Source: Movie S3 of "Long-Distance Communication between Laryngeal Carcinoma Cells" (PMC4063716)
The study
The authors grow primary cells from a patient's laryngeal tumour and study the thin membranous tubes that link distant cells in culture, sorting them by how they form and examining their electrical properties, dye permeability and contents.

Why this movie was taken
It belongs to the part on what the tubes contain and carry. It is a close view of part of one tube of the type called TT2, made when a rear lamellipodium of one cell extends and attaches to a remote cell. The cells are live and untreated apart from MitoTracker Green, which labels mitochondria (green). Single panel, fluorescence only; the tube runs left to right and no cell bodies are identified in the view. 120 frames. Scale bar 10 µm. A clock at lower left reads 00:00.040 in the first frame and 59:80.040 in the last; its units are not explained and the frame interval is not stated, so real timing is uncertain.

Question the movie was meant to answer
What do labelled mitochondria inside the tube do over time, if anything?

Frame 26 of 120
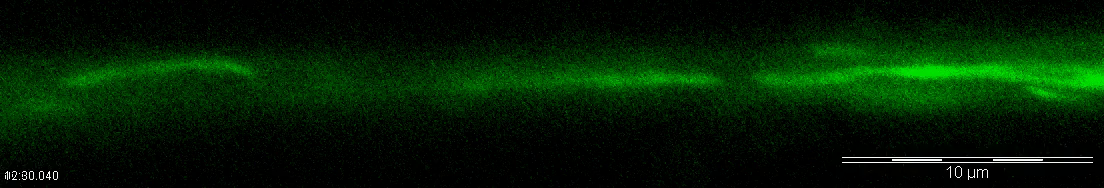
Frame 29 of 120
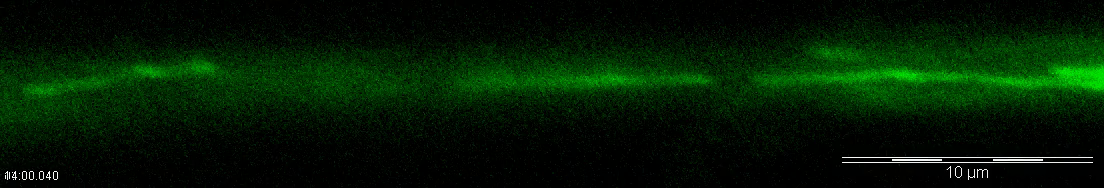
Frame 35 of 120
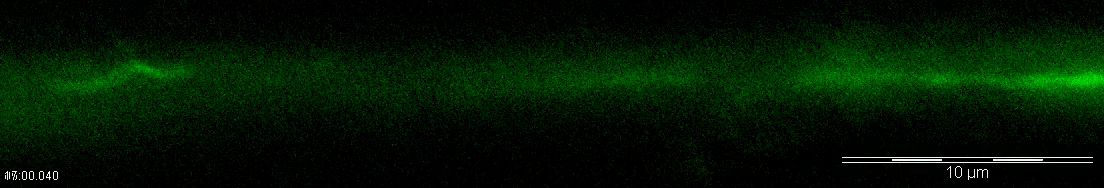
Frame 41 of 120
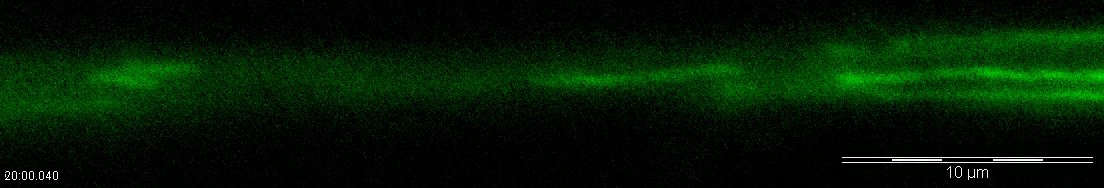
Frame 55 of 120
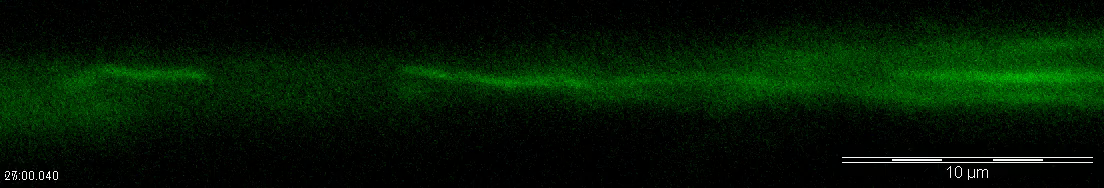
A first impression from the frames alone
The fastest run starts where a short mitochondrion had been parked at the tube edge for many minutes. Seen: a short side mitochondrion about 2 µm long keeps its place at the upper edge from frames 24 to 48 while neighbours move. It is not distinct in frames 52-55. In frame 58 the near end of a new upper strand lies at almost the same axial and lateral position, and by frame 64 that strand has extended far along the same edge. The notes describe the parked body and the new strand separately. Inference: the parked body may be the visible tip of a longer mitochondrion that switched from anchored to mobile, or it may mark a docking or track-loading site used by another mitochondrion. Long waiting followed by sudden motion would fit release from an anchor or recruitment of a motor.

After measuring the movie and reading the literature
Moving mitochondrion stops where another had been parked
In one tube between two cancer cells, a 2 µm mitochondrion stayed near one place for about 14 minutes and faded from view; about 3.5 minutes later the tip of a much longer mitochondrion appeared there, halted for a minute and ran on 12 µm, but the movie shows this once and cannot show whether the two are the same object.

What would settle this finding cannot be done with the file: follow one object through frames 55-57, where neither is clearly visible, or mark the parked body with a second label. The event was seen once, in one tube.

The movie shows mitochondria sharing a crowded tube between laryngeal carcinoma cells, one frame every 30 s. A 1-2 µm mitochondrion lies near the upper edge, 33 µm from the left limit, from frame 23 to 51, about 14 minutes. It is several times above the empty-edge control. It drifts about 1 µm, vanishes in frames 33-37 and returns. It fades again in frames 52-57. That fading proves neither departure nor mere defocus: central strands blur in both spells, but they are equally blurred in frames 58-60 when the upper strand is bright.

In frame 58 a strand at least 7 µm long is suddenly present. Its left end lies within about 0.3 µm of the body's later left-end position and stays there through frame 60. So there is first a halt. The tip then advances 4.7, 4.8 and 2.6 µm in successive frames. The peak, 0.16 µm/s, is ordinary for nanotubes (maximum 0.256 µm/s in heart cells) and nearly matched by the central strand (4.6 µm in frames 62-63), so "fastest run" is not established. The rear signal stays constant, so the strand lengthens or is fed from the right.

Is it the same mitochondrion? Probably not, by inference. The body shows no in-focus neck in frames 43-51, and another strand lies separately further right on the upper edge. But that strand lies higher than the launched one and cannot be traced into it. It had also come forward in frames 40-42 and drawn back short of the site. A brief bright tip in frames 59-60 would fit a released bulb or fusion.

Is the site special? The tube's outer glow widens there, but halts are common: 43 left-end halts of at least three frames, spread along the tube. Only four are near this position: two are the parked body, one is this strand, one is a deeper central strand. Chance therefore remains a strong rival. Docking machinery is untested.

The source paper says only that mitochondria are present and can move in tubes; Figs 3 and 10 add tubulin, actin and fixed tissue. The nearest known result, in zebrafish axons, is that moving mitochondria pause more often near stationary ones and usually continue onward. What is left as new is one ambiguous example in a tumour-cell tube. No other movie opened shows mitochondria.

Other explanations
1. Coincidence, with focus (about 30%). For: halts of 3 or more frames are common and spread out (43); the body's left end itself ranged over 1.2 µm; one event, chosen afterwards; body visibility correlates with sharpness of the central strands (r 0.64, f23-57). Against: end position matches within 0.3 µm in the later frames and on the same edge, and other upper-edge left ends rarely fall there (2 of 140 in f61-120, a check, after the strand had filled the site).
2. Visible tip of one long mitochondrion, neck out of focus, later released (about 15%). For: same end position and halt; a faint ridge (4.5-7) to the right in f38-40. The bright tip in f59-60 (28k per 50 px against a strand norm of about 21k) is gone by f62; the excess is close to the low end of the body's own signal (8-16k). Against: near-zero ridge beside the body in f43-51.
3. Body and arriving strand met and fused (about 10%). For: the same bright tip. Against: cannot be told from a bulbous tip.
4. Specific docking or motor-loading site (below 5%, within the best explanation): no cytoskeletal or adaptor label.

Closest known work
Nearest: PMC6579510 (opened, passages). In zebrafish axons moving mitochondria pause more often near a stationary one, which can act as a roadblock, and after a pause mostly continue in the original direction. Same: a pause at a parked-mitochondrion site, then onward motion. Differs: neurons, many tracks, statistics. Left as new: one possible example in a tumour-cell tube, with the parked body not visible when the tip arrived.
PMC5833423 (opened, passages): saltatory, microtubule- and KIF5B-dependent mitochondrial motion in heart-cell nanotubes, mean 17.5 nm/s, maximum 256 nm/s; 160 nm/s is within that range.
PMC7478960 (opened, passages): KIF5B-driven dynamic tubulation, thin tubules rapidly extended from mitochondria; similar to a tip advancing while the rear stays, but not in intercellular tubes.
PMC4930613, PMC6751374 (search abstracts only): syntaphilin anchoring of mitochondria in axons and growth cones.

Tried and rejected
Repeated frames: rejected. Noise: rejected by the empty-edge control. Fading in f52-57 as proof of departure: rejected, since the body also faded in f33-37 and came back. Fading as proof of mere defocus: also rejected, because central-strand sharpness was just as low in f58-60 (16-19) when the upper strand was bright (28-56); the measure does not report focus at the upper edge. A special stopping site: not supported by the halt count. Automated ranking of strand-end speeds failed, its largest jumps of 9-15 µm being strands merging or breaking in the segmentation, so speeds are compared only for hand-checked ends. Brightness test of whether the body stayed behind: inconclusive.

